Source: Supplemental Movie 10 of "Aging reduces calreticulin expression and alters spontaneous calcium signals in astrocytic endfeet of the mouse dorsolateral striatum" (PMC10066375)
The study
The authors image spontaneous calcium signals in astrocytic endfeet, the processes that ensheathe blood vessels, in acute slices of the dorsolateral striatum from mice of different ages, and test which calcium sources feed these signals.

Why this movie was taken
It belongs to the calcium-source experiments on endfoot mitochondria, here in a young mouse (3–4 months). An AAV expresses mitochondria-targeted GCaMP6f (mito7-GCaMP6f) in astrocytes; it appears to be the grey/white signal, brighter when mitochondrial calcium rises. Red is tomato lectin labelling blood vessels. Single panel, confocal, 40x objective, 1 frame per second; printed clock 0 to 200 s. Scale bar 15 µm. The label reads "No CPA" at the start and "20 uM CPA" at the end, in the same field. CPA inhibits the SERCA pump and depletes endoplasmic reticulum calcium; slices had 15 min in CPA before the second recording, so the clock probably skips that interval. The exact switch frame is not stated.

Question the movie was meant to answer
Does calcium influx into mitochondria next to the vessels depend on endoplasmic reticulum calcium stores?

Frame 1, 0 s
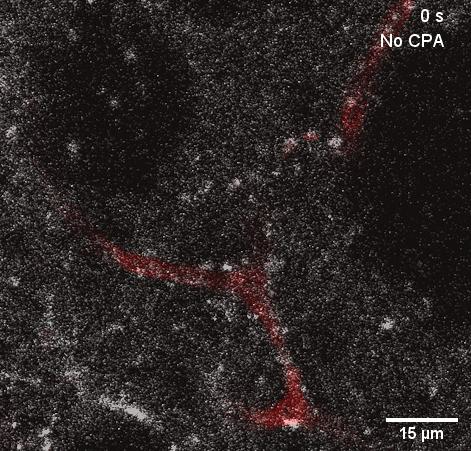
Astrocytes here wrap a branching capillary, marked by tomato lectin, and their endfoot mitochondria sit at rest with stores intact. Mito7-GCaMP6f reports calcium inside the mitochondrial matrix: bright puncta line the vessel wall at the branch point and along the descending limb, probably single mitochondria or small clusters in endfeet, while others lie out in the neuropil in finer processes. A brighter elongated streak away from the main labelled vessel is probably a thicker astrocyte process packed with mitochondria, or an endfoot on a vessel mostly out of focus. The large, nearly signal-free areas may be striatal axon bundles, which contain few astrocyte branches.

In astrocytes generally, SERCA keeps the endoplasmic reticulum loaded, IP3 receptors release that calcium, often close to mitochondria, and the mitochondrial uniporter takes it up, driven by the matrix's negative potential. This uptake buffers local calcium and can stimulate ATP production. Calcium entering across the plasma membrane could feed the same uptake, so CPA, by emptying the reticulum, tests which source matters.

Most puncta are dim against a noisy background, suggesting low matrix calcium in most of them. A single frame cannot separate an ongoing influx from dense mitochondria or strong expression; only changes over time will show that.

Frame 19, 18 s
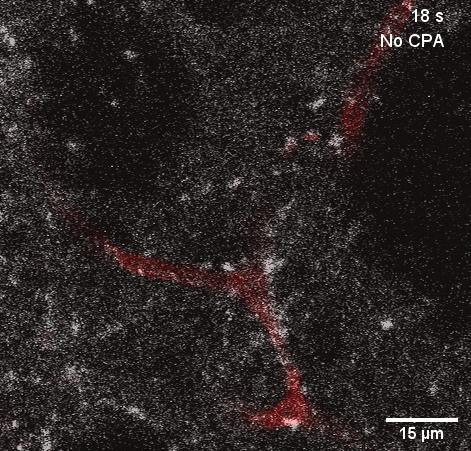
Mitochondria in separate astrocyte compartments are taking up and releasing calcium at different times, with stores intact and no stimulus applied. The bright streak away from the main vessel loses most of its mito7-GCaMP6f signal within about 6-7 s, leaving a small spot. That corrects my first reading: its brightness was partly a matrix calcium transient already decaying, not just packed mitochondria. A distant neuropil cluster brightens by 8-9 s and fades by 18 s, while a small spot beside the upper vessel appears around 12 s and stays lit.

From 16 s, mitochondria on one side of the capillary branch point brighten together, and by 17 s a second stretch roughly 10-17 µm down the descending limb joins them, along with a fine process leading away from the junction; all were dim at 15 s. This is an endfoot event, perhaps a local cytosolic calcium rise reaching several mitochondria through the uniporter, although a less responsive gap separates the two stretches, so two endfeet could also be involved. Neighbouring puncta across the junction hardly change, arguing against a focus shift. Whether the calcium comes from the reticulum or from outside the cell cannot yet be told.

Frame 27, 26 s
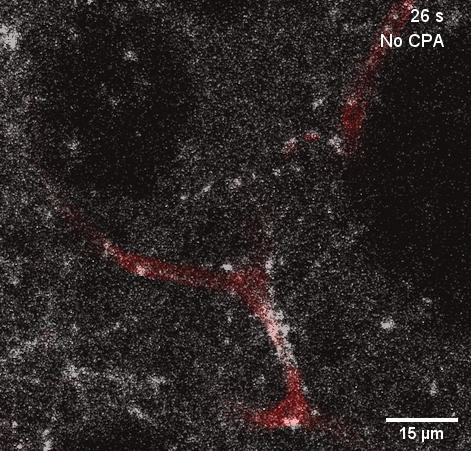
Mitochondria along the descending capillary limb now take up calcium together, in the strongest perivascular event so far and with stores still intact. This stretch, about 13 µm long, is dim at 22-23 s, partly lit along its whole length at 24 s and fully bright at 25-26 s. At one frame per second no travelling front is resolved, so probably one endfoot's cytosolic calcium rose almost at once and many uniporters responded.

This is a second response of the same limb. Part of it was already lit, more weakly, during the junction event of 16-21 s, then recovered almost fully; one punctum on the limb fired at 17-19 s, was dim again by 22 s and is now brighter than before. Its mitochondria could therefore clear a load and refill within about 7 s. This time the junction does not refire: it is still fading from the first event. A fine process meeting the limb brightens at 18-20 s and is gone by 22 s, so a link with the second rise is only a guess.

Two puncta farther out on the side limb and some neuropil processes also brighten by 25-26 s, while the steady punctum at the junction barely changes. This could reflect calcium spreading through one astrocyte, or coincidence.

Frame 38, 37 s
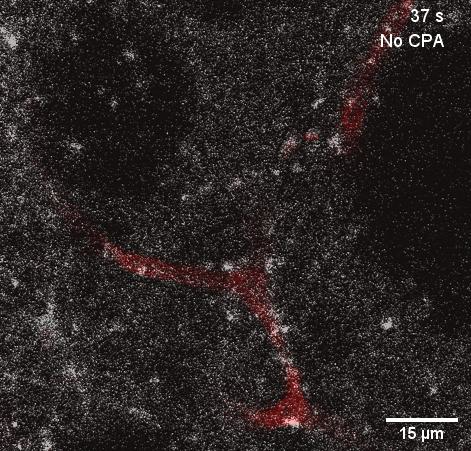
The endfoot mitochondria along the descending limb are now releasing the calcium they took up, and the event ends without a stimulus or drug. Their mito7-GCaMP6f signal has dropped clearly by 28 s and most of the continuous bright stretch has broken up by about 29-30 s, so for most of the endfoot the transient lasts roughly 5 s. Cytosolic calcium probably fell as SERCA and plasma membrane pumps cleared it, so uptake slowed while mitochondrial exchangers such as NCLX exported the matrix load.

Unloading is uneven. One punctum at the limb wall, lit with the rest at 24-25 s, keeps about half of its rise at 37 s, so neighbouring mitochondria in the same stretch clear calcium at very different rates, or this one keeps receiving it.

The steady punctum at the junction stays bright, so neither bleaching nor a focus shift explains the loss. Neuropil processes that were active at 26 s also dim. A small spot just off the limb brightens at 32-33 s, fades by 35 s and returns at 37 s, and a neuropil patch farther away starts to brighten at about 35 s. These staggered onsets favour locally controlled uptake over one tissue-wide wave. The source of the calcium remains open.

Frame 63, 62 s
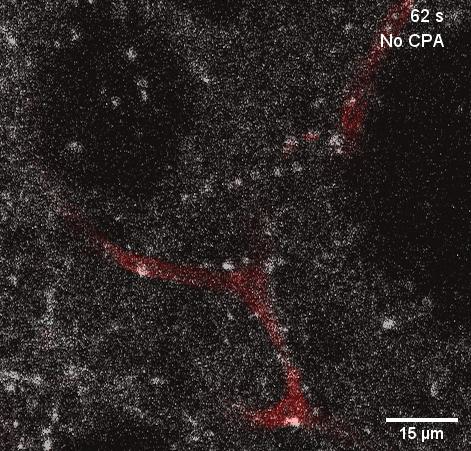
Calcium uptake has moved away from the labelled capillary: mitochondria in two neighbouring astrocyte processes take up calcium one after the other, while the endfeet on the descending limb stay quiet, with only weak puncta. The neuropil patch that was rising earlier extends at 38 s into a bright, bent process about 15 µm long, peaks at 39-40 s, then falls mostly back to a faint residue by 43-45 s. By 45 s a second process, roughly 15 µm away, and a short branch beside it are strongly lit. This second process dims more slowly and is still faintly visible at 62 s, perhaps because calcium entry lasted longer or matrix export was slower.

The sequence could be calcium spreading within one astrocyte or between coupled astrocytes, but no front crosses the gap, so independent local events fit equally well. Faint lectin at the base of the first process hints that it may be an endfoot on an out-of-focus vessel. The steady puncta at the junction persist. All of this is still baseline, so the calcium source remains untested.

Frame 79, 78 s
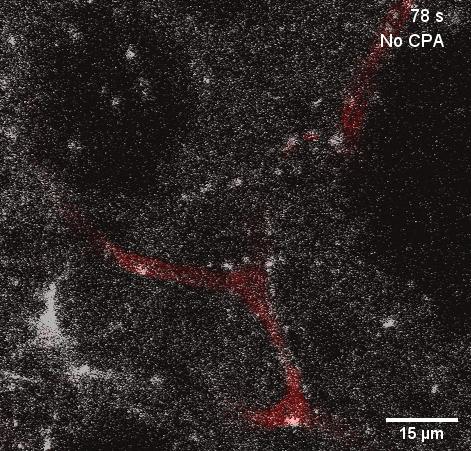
Mitochondria in the astrocyte processes away from the main labelled capillary are taking up calcium again, still without CPA, and activity appears to pass from one process to the next. A process about 12 µm long, quiet at 72 s, is lit within one second at 73 s and brightest near its proximal end at 75 s. By 78 s it has partly dimmed, while the upright process with faint lectin at its base, quiet until 77 s, shines strongly along its length.

This upright process is probably the one that fired near 40 s. If so, its mitochondria had cleared their load and could respond again within about 40 s. Weak signal now bridges the two processes, making spread within one astrocyte more plausible than before, perhaps by IP3-driven calcium release, though independent triggers remain possible.

The capillary is not entirely silent. Mitochondria at the junction that took part in the 16 s event flare again at 70-74 s, over a few micrometres and more weakly, without recruiting the descending limb. They do so before the distant process lights, so nothing links the two. The steady junction punctum persists, and uptake remains local.

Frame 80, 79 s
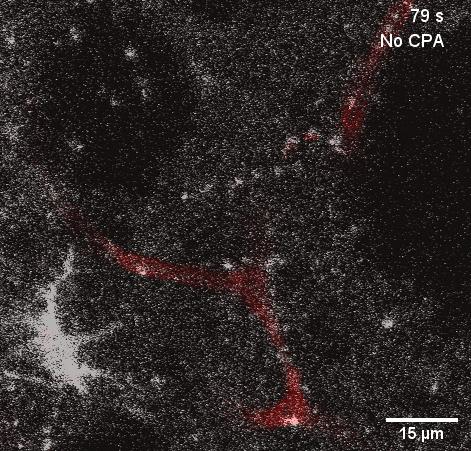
Mitochondria across what is probably the core of one astrocyte now take up calcium together, in the largest event so far and still without CPA. Within one second, strong mito7-GCaMP6f signal spreads down from the upright process, fills the gap to its neighbour and relights that process, which had been dimming. It also extends about 6-7 µm up a thin branch toward the capillary's side limb, and a finer side branch about 10 µm long appears.

This continuity corrects my earlier picture of two neighbouring processes: they are more likely parts of one cell, perhaps its soma and main branches, although overlapping cells remain possible. Fast recruitment in several directions suggests a cytosolic calcium rise regenerating as it spreads, probably through IP3 receptors, but that is untested. The signal looks saturated, so peak uptake cannot be judged.

The upper branch stops short of the capillary, and neither the adjacent limb nor the descending-limb endfeet clearly respond, so uptake has not visibly reached those endfeet.

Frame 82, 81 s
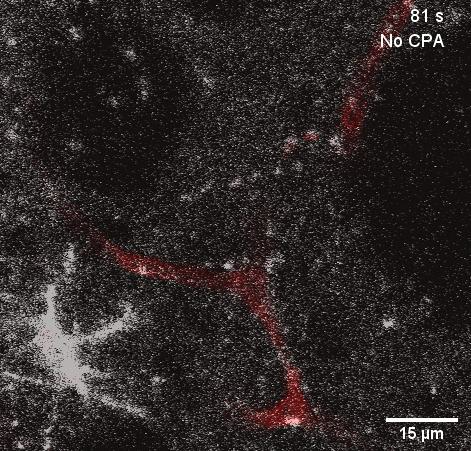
The calcium rise is spreading outward from the astrocyte's core, and mitochondria in its radiating branches are now taking it up, still without CPA. The side branch, faint at 79 s, is strong by 80 s and lit to a forked tip at 81 s. A second branch leaving the lower end of the core is weak until 80 s, then shines along about 15 µm one second later. This star-like pattern strengthens the view that the core is one cell's soma and main branches.

Core-to-branch order at roughly 10 µm/s suggests a regenerating cytosolic rise, perhaps by IP3 receptor release, with mitochondria responding as it passes; simple diffusion would probably weaken along such thin processes.

The branch toward the side limb gains little more. It stays lit to its tip, with a thin, weakly lit stretch partway along that probably holds few mitochondria, so its calcium rise seems to have reached its end already. Endfeet on both labelled limbs still show no clear response.

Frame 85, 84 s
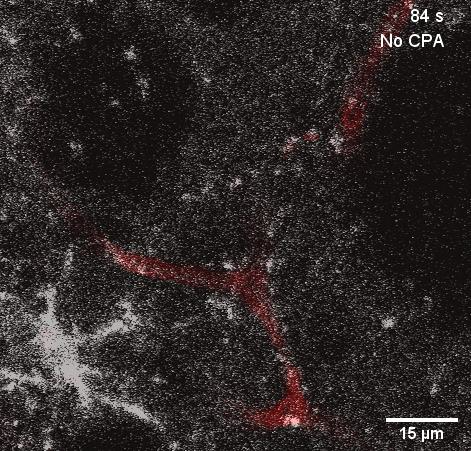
The astrocyte's calcium event is still reaching outlying mitochondria while the core starts to decline, and capillary endfeet now begin to respond, still without CPA. Along the outer part of the side limb, the mitochondria at the vessel wall are quiet through 82 s, begin to brighten at 83 s and are clearly lit at 84 s, about 5 s after the core. The nearest lit branch tips lie some 7-10 µm away with no lit path between, so this could be a delayed arrival in the same cell's endfoot, a signal passed to a neighbour, or coincidence.

The lower branch lights about 4 µm farther out by 83-84 s, slower than the spread between 80 and 81 s. The core stays very bright but thins at its margins by 84 s, probably as matrix export begins to exceed uptake. In the branch toward the side limb, the stretch nearest the core drops back almost to rest at 84 s while its outer part stays lit.

A small patch just below the capillary junction brightens at 83 s and persists; it may be an endfoot or a fine perivascular process. A faint strand appears at 84 s in the roughly 15 µm gap between it and the forked branch, hinting that calcium is travelling toward the vessel, but the gap is not continuously lit. The descending-limb endfeet remain quiet.

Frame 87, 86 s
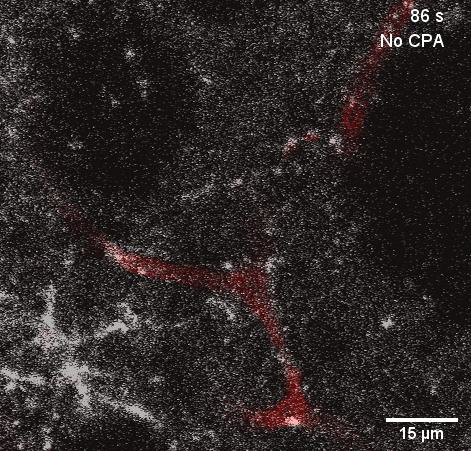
The astrocyte's mitochondria are now unloading just as endfoot mitochondria on the side limb reach their peak, with stores still intact and no CPA. A wall stretch about 6 µm long, dim at 82 s, has more than doubled its mito7-GCaMP6f signal by 85-86 s and rises along its length at once rather than as a front. Puncta beside it on the limb and the descending limb do not brighten to match, so this is a local endfoot event and not a change of focus. Its timing suggests a link with the large rise, but nothing here shows calcium crossing to the vessel.

Recovery begins in the core: its signal thins at 85 s, and by 86 s the core has split into an upper and a lower cluster joined only by faint signal. The proximal part of the forked branch fades while its tip stays lit, and the lower branch likewise keeps its brightest stretch farther out. This roughly follows the order of recruitment, as expected if cytosolic calcium falls first where it rose first and matrix export then overtakes uptake. Denser mitochondria in the distal segments could also prolong their signal.

The dimmer gap in the core may be a mitochondria-poor region, such as the nucleus, so the split need not mean two cells. The patch below the junction persists as a short curved process, and the faint strand toward it stays lit without closing the gap.

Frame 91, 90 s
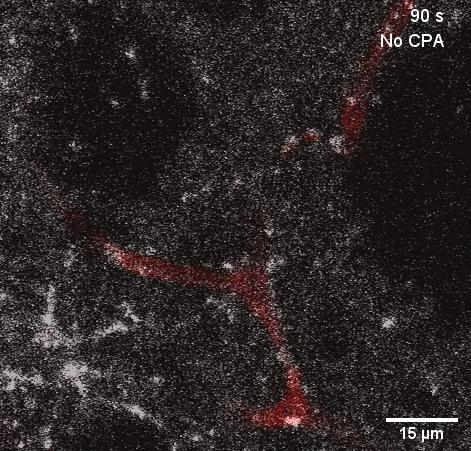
The astrocyte's mitochondria keep unloading, but far more slowly than they filled: recruitment took only a few seconds, whereas much of the core and its branches still carry mito7-GCaMP6f signal about 11 s after the large rise began. The upper and lower core clusters shrink and the gap between them darkens, while the lower branch narrows to a broken line. The forked branch changes least, keeping its tip lit at 90 s.

The side-limb endfoot is unloading too. Its wall stretch held its peak for about 3 s and has lost roughly half of its rise by 89-90 s, so it recovers on a time scale of several seconds, as the limb endfeet did earlier.

Matrix export is probably the slow step. NCLX carries most mitochondrial calcium efflux in brain (PMC10478152), and calcium-phosphate buffering in the matrix or lingering cytosolic calcium could prolong the tail. GCaMP6f itself normally releases calcium too quickly to account for it.

The curved process below the capillary junction dims by about half and then levels off, still above its resting level. The descending-limb endfeet stay quiet throughout, so the astrocyte's event was accompanied by uptake at one capillary limb and not at the other.

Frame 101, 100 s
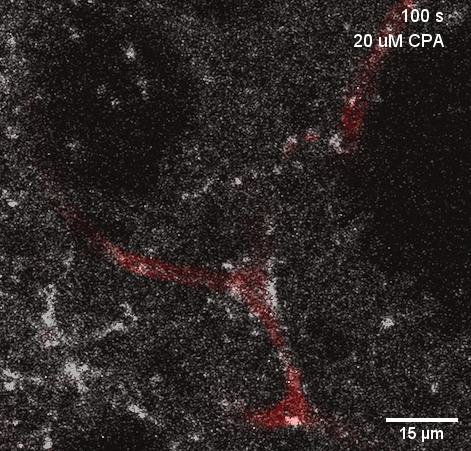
Endfoot mitochondria at the capillary junction now take up calcium in a new perivascular event, while the astrocyte's core and branches and the side-limb endfoot are still slowly unloading. The outer wall of the junction is quiet at 94 s, but one second later a stretch of about 8 µm is bright. Mitochondria at the opposite side of the junction join from 97-98 s and are still brightening at 100 s. This staggered recruitment suggests calcium spreading around the vessel within one endfoot, or neighbouring endfeet firing in turn. The outer wall lights about 16 s after the astrocyte's large rise with no lit path between them, and before the side that faces that cell, so delayed spread from it is only a guess.

A separate neuropil patch, away from the capillary, also lights at 93 s and fades over several seconds, another sign that local uptake is frequent while stores are full.

The label changes to 20 µM CPA at 100 s, yet the same junction transient and fading astrocyte branches carry over from 98 s. After 15 min of drug such continuity would be unlikely, so this is probably still a baseline frame with an early label. It should not be read as a response surviving store depletion.

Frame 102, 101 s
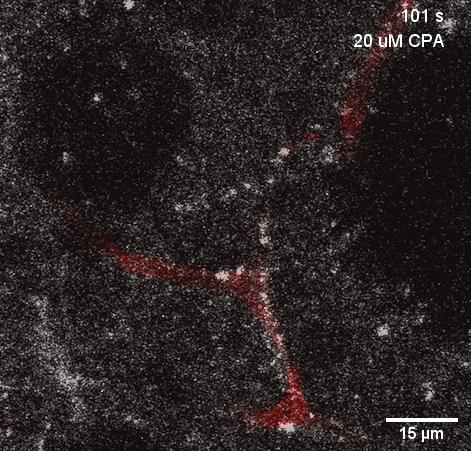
The recording has now almost certainly jumped to the same astrocytes after 15 min in CPA, when SERCA should be blocked and the reticulum largely depleted. Between 100 and 101 s the forked branch disappears, the astrocyte core becomes a diffuse haze, and the bright outer wall of the capillary junction goes dark, all at once. Mitochondria were unloading over many seconds before, so this abrupt reset is the skipped interval rather than fast calcium export or instant drug action. A companion CPA recording also jumps one frame after its label changes, which supports reading 100 s as the last baseline frame.

Mitochondria still carry mito7-GCaMP6f signal under CPA: compact puncta sit at the junction, along the descending limb and its lower end, and beside the faint upper branch. They may be resting mitochondria, or hold calcium that entered across the plasma membrane; one frame cannot tell.

The tissue has also moved. Mitochondria across the field sit 1.5-3 µm from where they were, by different amounts in different places, while the lectin picture is one still image that does not follow them. So the slice has shifted or stretched and the focal plane is probably not quite the same; the blurred core and the newly bright short branch above the junction may reflect that rather than CPA. Which mitochondria touch the vessel is now uncertain by about that distance. Whether new transients arise is the real test.

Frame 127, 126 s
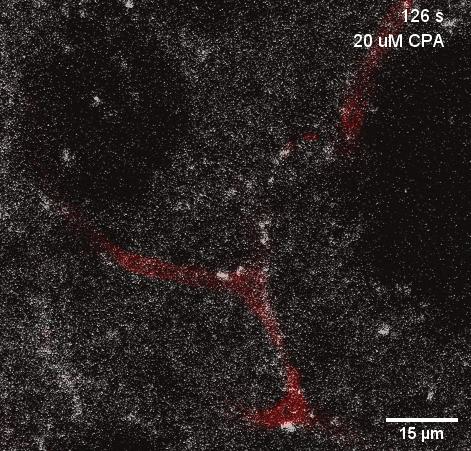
With SERCA probably blocked and reticulum stores depleted, the astrocytes' mitochondria are mostly quiet. For about 25 s neither the junction nor the descending limb shows a coordinated uptake event, and the former active core stays a faint haze. Baseline also had quiet stretches near these vessels, so this fits dependence on the reticulum without yet proving it.

One clear response does occur. At the far end of the side limb, where lectin fades, a patch of about 5 µm is dark at 115 s, doubles its signal by 116 s and decays to rest by about 128 s. Endfoot mitochondria there probably took up calcium that entered across the plasma membrane, perhaps through store-operated channels, or from an incompletely emptied store. Its one-second onset and decay over roughly 10 s are as quick as in the baseline endfoot events, so uptake and export still work here. It does not spread along the vessel, as might be expected without regenerative store release.

Puncta along the descending limb and upper branch dim gradually. Falling matrix calcium could explain this, but so could bleaching or slight focus drift. The junction puncta persist, so they probably mark resting mitochondria.

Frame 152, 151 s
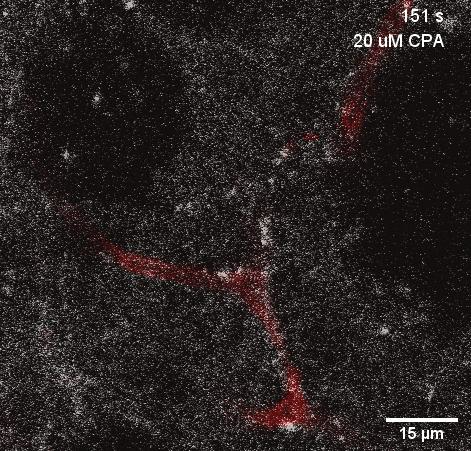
With CPA still present, the astrocytes' mitochondria make only small, local changes: over these 25 s no multi-micrometre endfoot event develops on either capillary limb or at the junction. The former active core remains a faint haze that only flickers, and the response at the far end of the side limb does not recur.

Three weak signals do appear. A neuropil spot away from the vessels brightens at about 139-141 s and fades by 145 s. A spot about 2 µm across near the lower end of the descending limb is brighter at 141-147 s, then falls back. In the short branch above the junction, mitochondria brighten by about a fifth within one second at 145 s and stay so to 151 s. Such a lasting step differs from the baseline transients; it could be sustained calcium entry, mitochondrial movement or a slight focus change.

Near the labelled vessel the lack of larger events is weak evidence alone, because apart from one small junction flare the endfeet were also quiet for about 50 s at baseline. The whole field says more: the first 50 s of baseline included two multi-micrometre endfoot events and several process events, while about 50 s in CPA has given one compact response and a few spots. That fits uptake that depends mostly on reticulum release. Because a fast transient occurred earlier under CPA, mitochondrial uptake is not wholly lost, but partial loss of membrane potential is not excluded.

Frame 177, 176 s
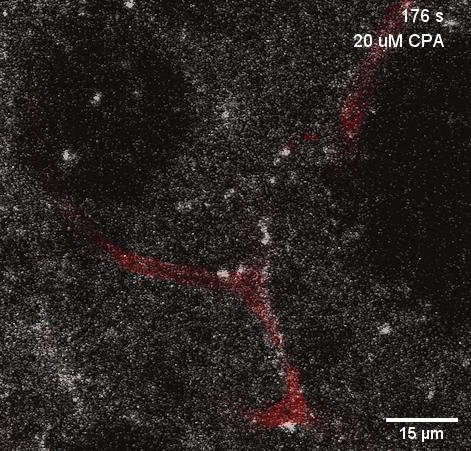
With CPA still present, the astrocytes' mitochondria show only weak, local calcium changes, and no endfoot event develops along either capillary limb or around the junction. At the flank of the former active core, a patch a few micrometres wide brightens abruptly at 168 s, nearly doubles by 172 s and is half faded by 176 s. The core itself barely changes. The patch never sharpens into lit branches or recruits the rest of the cell, unlike the baseline rise that ran outward within seconds. Calcium entry across the plasma membrane, or residual store calcium, could produce such a local rise, while depleted stores would probably be unable to regenerate and spread it.

A punctum at the edge of the signal-poor region brightens by about half within two seconds at 160-161 s and stays lit, and a diffuse neuropil patch above the junction rises slowly from about 160 s and then more clearly at 173-176 s. Steady puncta elsewhere keep their brightness to within a few percent, so focus alone is an unlikely cause; local uptake is more likely, although a mitochondrion moving into the plane could explain the single punctum. The main junction punctum partly recovers, so its dimming at 151 s was not irreversible bleaching.

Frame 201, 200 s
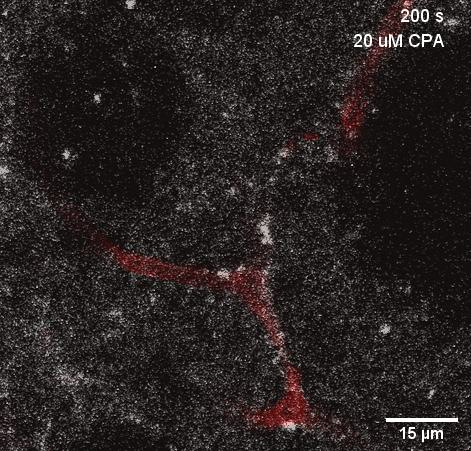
With about 100 s in CPA now recorded, the astrocytes' mitochondria still take up calcium only locally, and neither the labelled limbs nor the junction shows a coordinated endfoot event. In the short branch above the junction, mitochondria brighten by about 40% within two seconds at 178-179 s and hold that level to the end, without recruiting the adjoining wall. This lies beside a faint stub of lectin, so it may be an endfoot; sustained entry, mitochondrial movement or a small focus change could explain a step that does not decay. A patch about 6 µm from the side limb rises gradually from 191 s, peaks at 196 s and is gone by 199 s, just as another, roughly 8 µm farther from it, appears. A separate neuropil patch about 3 µm across nearly doubles at 191 s and stays lit. The neuropil patch above the junction fades, and the former core remains haze.

Baseline gave four multi-micrometre perivascular events, a small junction flare and a cell-wide rise; CPA gave one compact endfoot response, plus spots and steps that did not spread. Activity is therefore reduced and confined rather than abolished. This supports reticulum release as the main source of large uptake, with plasma membrane entry or residual stores probably feeding the rest. One field without a time control or washout, and with the tissue displaced between recordings, cannot exclude rundown, a changed focal plane or reduced mitochondrial potential.

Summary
Astrocyte mitochondria take up calcium in brief local bursts, probably through the uniporter when cytosolic calcium rises beside them, then export it more slowly. At baseline, endfoot mitochondria along the capillary fired four times without a stimulus: at the junction and part of the descending limb (16-21 s), along about 13 µm of that limb (24-29 s), along about 6 µm of the side limb (from 83-84 s), and around the junction (95-100 s). The junction also flared weakly at 70-74 s. Neuropil processes fired separately at 38-47 s.

From 73 s, one astrocyte built up a much larger event. Its core lit at 79 s, its branches by 81-84 s, and the side-limb endfoot about 5 s after the core. It unloaded from 85 s, with signal left at 100 s. Outward spread at roughly 10 µm/s suggests regenerating calcium release, although cytosolic calcium was not imaged.

At 101 s the recording jumps, almost certainly across the 15 min in CPA, and the tissue is displaced by 1.5-3 µm. Mitochondria still carried reporter signal. A small patch at the far end of the side limb responded (116-126 s), as did a patch at the flank of the former core (168-177 s) and a few spots elsewhere; a short branch above the junction stepped up at 145 and 178 s. None spread into branches or along the vessel.

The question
The movie answers partly. Large, coordinated perivascular uptake appears to depend on reticulum calcium: four multi-micrometre endfoot events occurred in 100 s of baseline, against one compact response in about 100 s of CPA (116 s). The cell-wide rise (79-84 s) also had no counterpart, and activity outside it fell to roughly a quarter. Small local rises persisted, so some calcium probably came across the plasma membrane or from incompletely emptied stores.

The events are few, and apart from the weak flare the endfeet were silent for about 50 s even at baseline. There is no vehicle time control, washout, or check of store emptying and mitochondrial potential, and the focal plane may have changed. The lectin is one still image, so which mitochondria touch the vessel is less certain after the jump. SERCA block can also affect mitochondria indirectly: in cultured astrocytes it brought prolonged calcium entry and mitochondrial fragmentation within 10-30 min (PMC12167414).

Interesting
1. The side-limb endfoot responded about 5 s after the astrocyte's core, while the descending limb stayed quiet. Calcium may have reached one endfoot of that cell with a delay, or the timing may be chance, since no lit path joined them. The response is secure; the link is not. Filling single astrocytes with dye and imaging cytosolic and mitochondrial calcium in three dimensions would test it.

2. Mitochondria filled within seconds but parts of the core were still unloading 20 s later, and one limb punctum held calcium for about 30 s after its neighbours cleared. Matrix export may be rate-limiting and differ between mitochondria, prolonging any metabolic effect. I am confident of the slow decay, less of its cause, because probable saturation hides the core's peak. Blocking or knocking down NCLX while imaging cytosolic calcium would separate slow export from continued entry.

3. The upright process probably fired at 38-40 s and again at 78 s, just before the cell-wide event, and the same limb punctum fired twice within 7 s. Such places could be favoured sites, perhaps rich in IP3 receptors or near active synapses. Confidence is low from two events each. Longer recordings, local IP3 uncaging and IP3R2-knockout mice would test this.

